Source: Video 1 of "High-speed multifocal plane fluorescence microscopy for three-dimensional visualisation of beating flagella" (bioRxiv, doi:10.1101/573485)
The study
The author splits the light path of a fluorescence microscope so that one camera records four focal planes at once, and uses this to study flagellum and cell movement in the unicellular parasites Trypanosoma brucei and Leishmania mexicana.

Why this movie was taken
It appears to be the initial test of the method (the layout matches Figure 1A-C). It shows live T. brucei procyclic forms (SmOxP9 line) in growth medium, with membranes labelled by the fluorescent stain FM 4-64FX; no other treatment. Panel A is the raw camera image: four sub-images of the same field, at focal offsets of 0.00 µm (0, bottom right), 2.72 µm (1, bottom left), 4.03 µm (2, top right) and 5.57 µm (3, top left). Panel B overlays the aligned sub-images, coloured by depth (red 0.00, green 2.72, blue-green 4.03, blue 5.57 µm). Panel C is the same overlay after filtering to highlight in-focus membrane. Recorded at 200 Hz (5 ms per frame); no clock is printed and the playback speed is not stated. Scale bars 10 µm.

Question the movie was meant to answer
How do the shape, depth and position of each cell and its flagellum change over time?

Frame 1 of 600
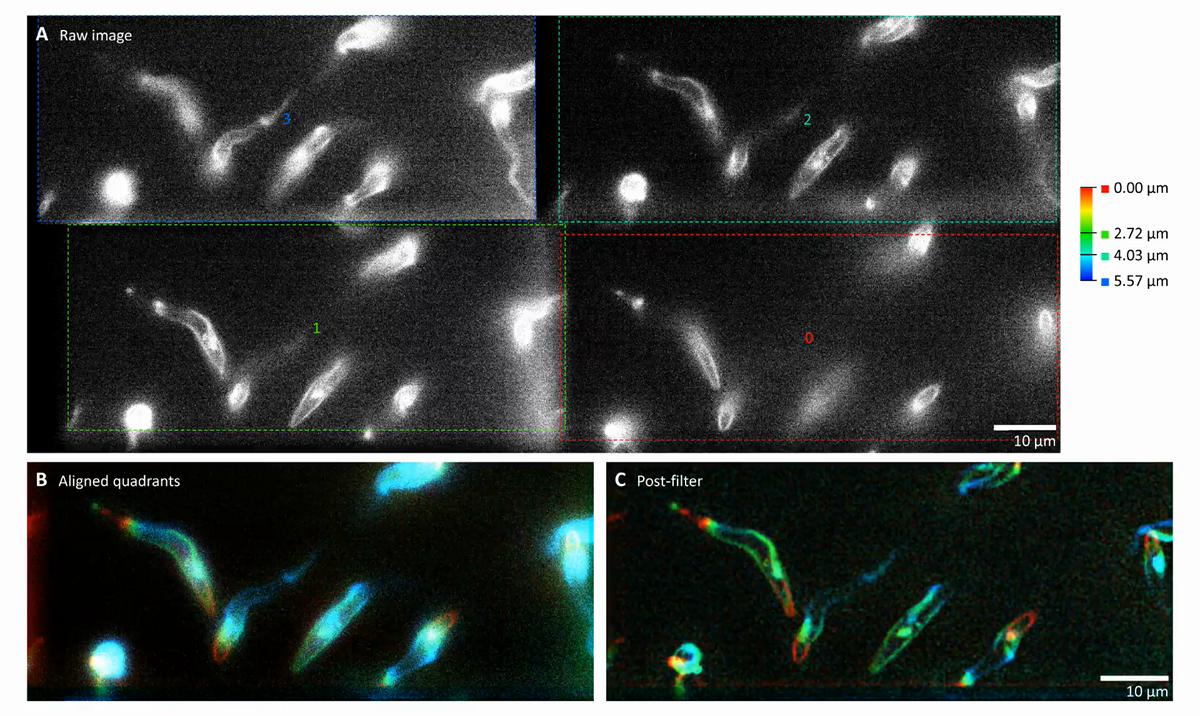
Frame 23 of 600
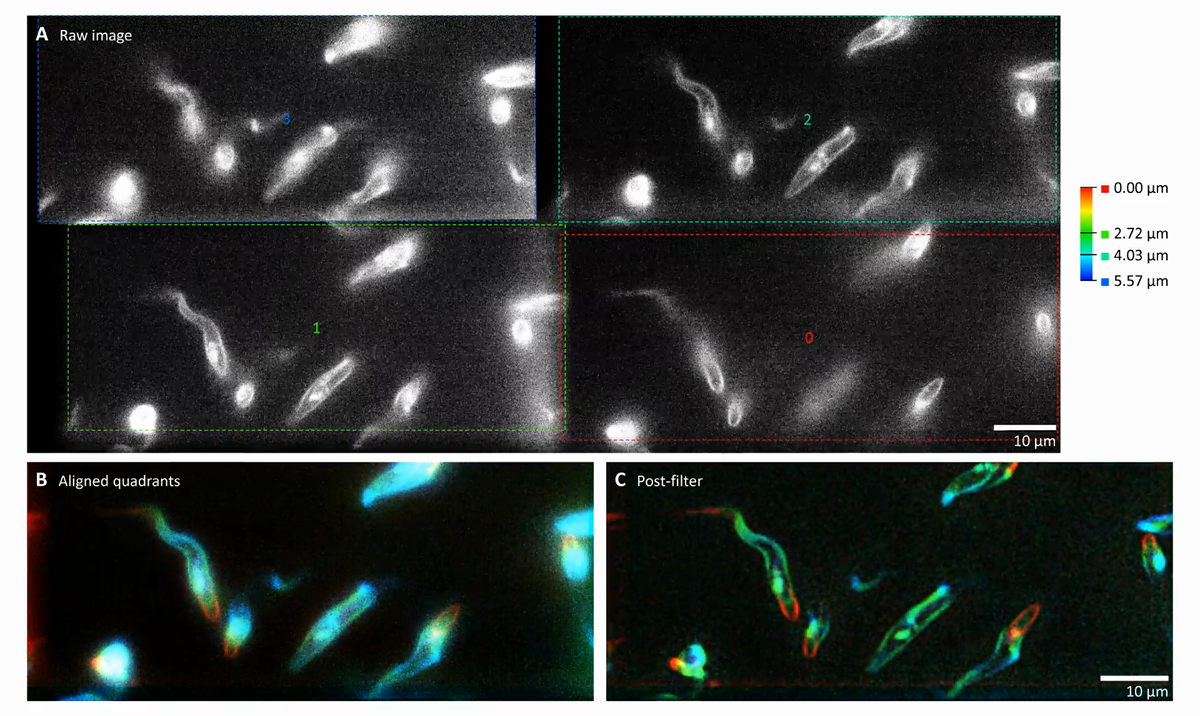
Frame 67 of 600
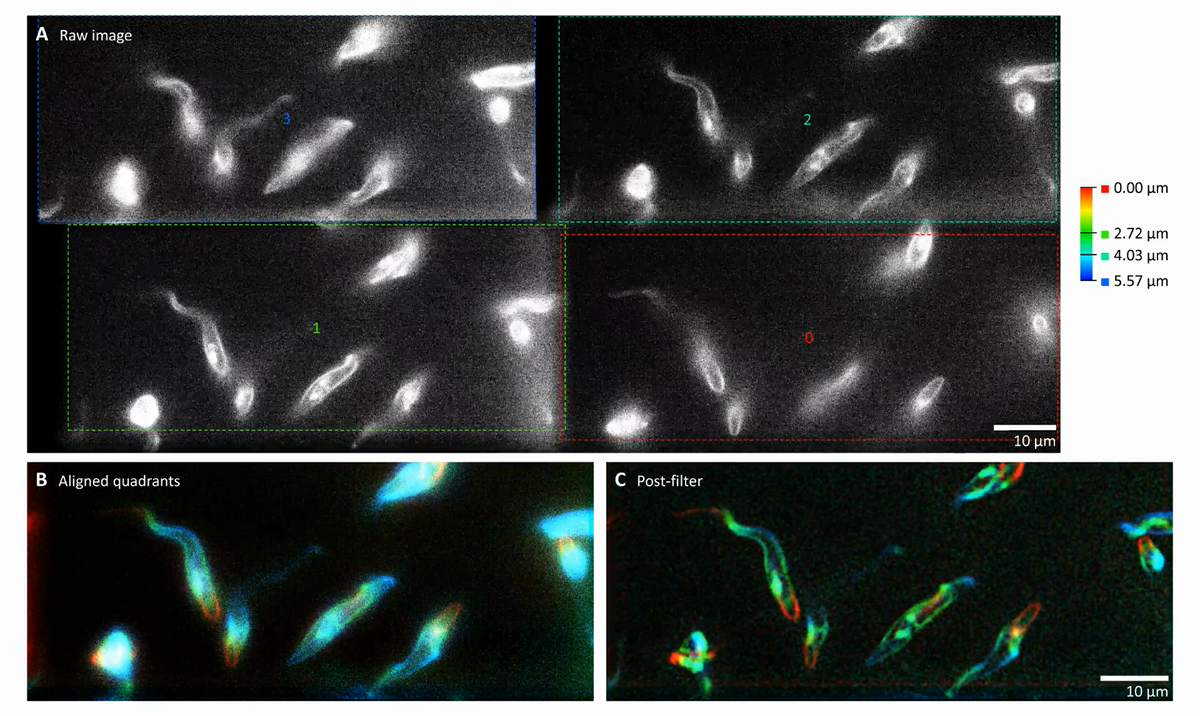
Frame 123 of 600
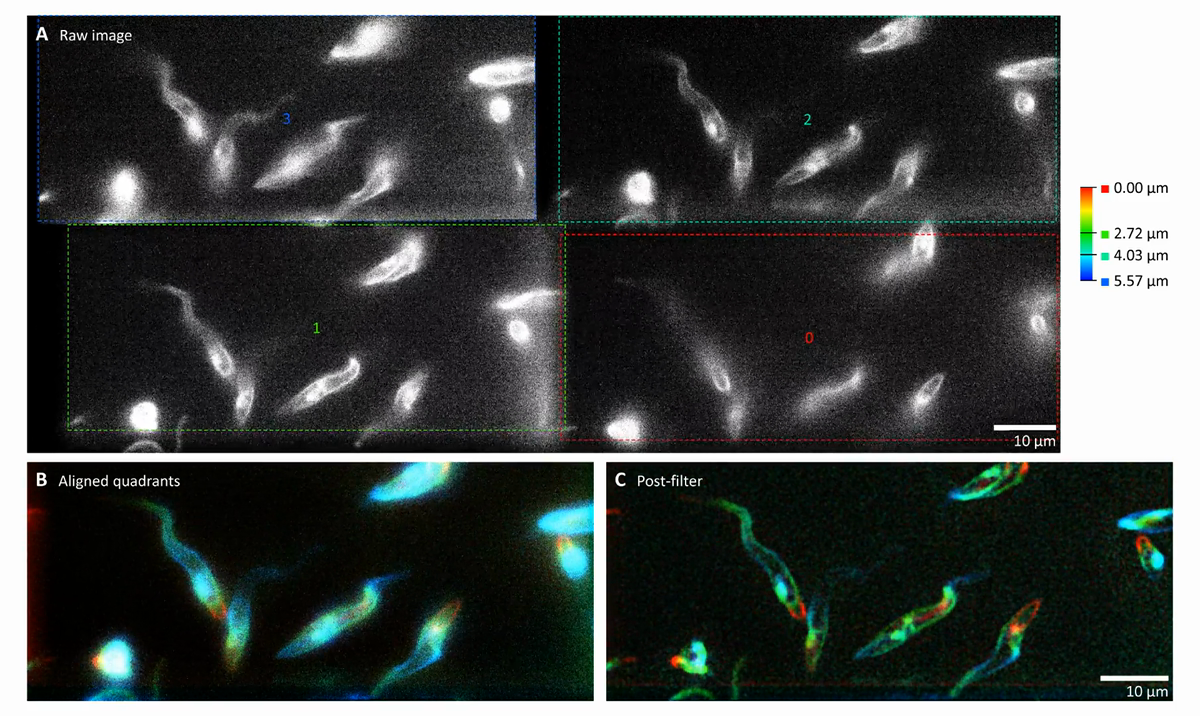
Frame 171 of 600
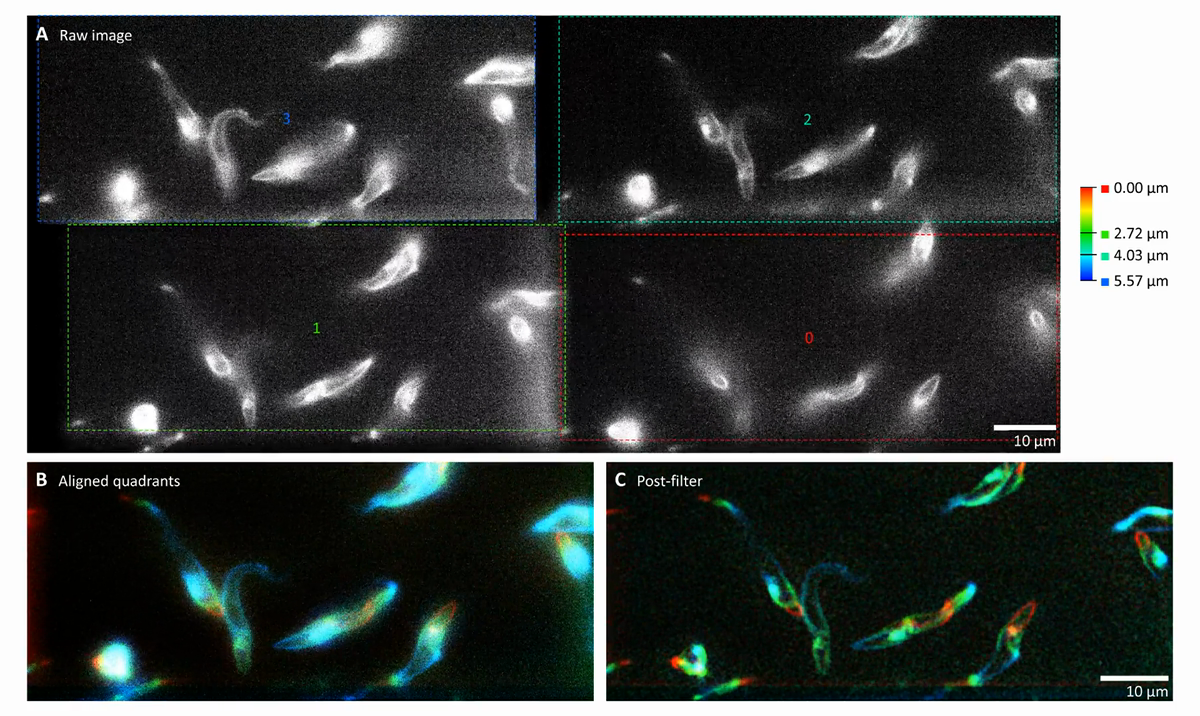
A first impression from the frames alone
Sustained base-to-tip beating in three neighbouring procyclic cells, with little or posterior-first travel. Frames: bends repeatedly form in the anterior body and run out to the tip. In the central cell and the neighbour this lasts for most of 3 s. Bodies shift only a few µm, partly posterior-first. Established knowledge: procyclic cells usually swim with tip-to-base waves, and base-to-tip beats serve reorientation. Inference: the reversed mode is locally favoured here, perhaps by confinement, contact, dye or light. The same mode in three adjacent cells is more than one cell's occasional reversal would predict.

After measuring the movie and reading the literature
Tumbling trypanosomes beat their flagella in reverse
Three neighbouring parasites in this movie do send bends outward to the flagellar tip, the reverse of normal swimming, but the paper itself reports this for every tumbling cell it filmed and uses one of these three as its figure example.

What cannot be tested comes first. Whether contact, glass, dye or light favours reversed beating needs isolated, unstained or low-light cells, and none are in these movies. What follows concerns the beat itself.

A trypanosome normally swims flagellum first, driven by waves running from tip to base. The first reader saw the opposite in three neighbouring procyclic cells, and this is correct. Along each flagellum I followed sideways displacement through time. In the central cell 89-97% of travelling-wave power moves base-to-tip in 5 of 5 windows from frame 135 to 599, beyond every surrogate, at about 6-8 Hz in the four windows where this was measured. The tilted neighbour gives 73-95% in 4 of 4 windows, two of them patchy. The long cell gives 88% or more in its first three windows, then weakens; by frames 500-599 it is nearly still and has no direction (51%). So all three beat in reverse, but only two of three keep it up. A fourth cell was not resolved. The same code gives 2% for a Leishmania cell that the paper describes as tip-to-base. The central cell drifts roughly 5 µm posterior-first in 3 s; drift of the others was not measured.

Video 2 supports this in part. Of three tumbling cells not in this movie, two show outward waves in at least one window; one of those gave no direction in another window, and the full-beating cell was not resolved.

The source paper already reports the finding. Tumbling cells sedimented near the coverslip, all had a base-to-tip beat, and in 75% of 28 cells waves began mid-flagellum while the proximal half stayed still. The first example in Figure 2A, at 1205-1325 ms, is this movie's central cell. The quiet proximal part in my kymographs matches that description.

This undoes the argument that three agreeing neighbours exceed chance. If settled tumbling cells are filmed, and all tumbling cells beat in reverse, agreement is expected. That this field lay at the coverslip is inferred.

A local influence stays possible. Bloodstream forms sustain reversed beating only with mechanical resistance (PMC3499580), and these cells overlap or touch in projection. Yet the chamber is 250 µm deep, and the central cell beats outward while visibly apart from its neighbour.

All four figures were opened; S1 is calibration only. What remains beyond the paper is small: one cell that stops, and a shared mode in three cells of one field, without controls.

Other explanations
1. Contact or nearby glass sustains the reversal. For: bloodstream forms sustain base-to-tip beats only under mechanical resistance (PMC3499580); the cells overlap or touch in projection. Against: the chamber is 250 µm deep, and the central cell beats outward while visibly separate from its neighbour. Nearby glass is not excluded. About 15% as a contributor; not exclusive of the best explanation.
2. Dye or light stress. For: the stain is in the medium, and the long cell stops. Against: outward waves are present in the first windows of the long cell, and reversed beating is reported in other work without this stain. No stain or light control was found in the source text. About 10%, as a contributor.
3. Projection or aliasing artefact. Against: 200 Hz sampling of a ~6-8 Hz beat, smooth frame-by-frame motion, and the opposite reading in Leishmania. For: full 3D tracing was not done, and 2 windows gave no direction. Below 2% for the central cell; higher, about 5%, for the neighbour's patchy windows.
4. A motility mutant. Against: SmOxP9 is described with no motility mutation. Below 2%.

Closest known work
PMC6737910 (opened at passages): the journal version and nearest result. Same cells, same reversed beat, n = 28, ~5 Hz. Left over: only the untested idea that neighbours reverse together, and one cell that stops.
PMC3499580 (opened at passages): bloodstream forms; sustained base-to-tip beats swim backward under confinement at 13.1 Hz; without it, beats alternate and cells tumble. Differs in life stage, frequency and in needing resistance.
PMC10745224 (opened at passages): trapped T. brucei, 40.3% of 500 'reverse' swimming at a corner. Differs in device; wave direction not given in that passage.
PMC5570225 (opened at passages): in tsetse, procyclic groups reverse and back out of clusters. Differs in being in the insect and in leaving the cluster.

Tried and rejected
The first surrogate was run on one window only; it was replaced by one for every window, and a window at 330-405 for the central cell and 235-300 for the neighbour was added. The argument that three adjacent cells exceed chance was rejected: the paper found this beat in all 28 tumbling cells. No direction is claimed for the lower-right cell, the long cell at 500-599, Video 2 cell A2 at frames 1-60, or Video 2 cell B. Repeated frames excluded. Pocket tracking is rough because it hops between two bright spots. Searches on surface, confinement and light effects gave nothing closer among the listed results; not exhaustive.

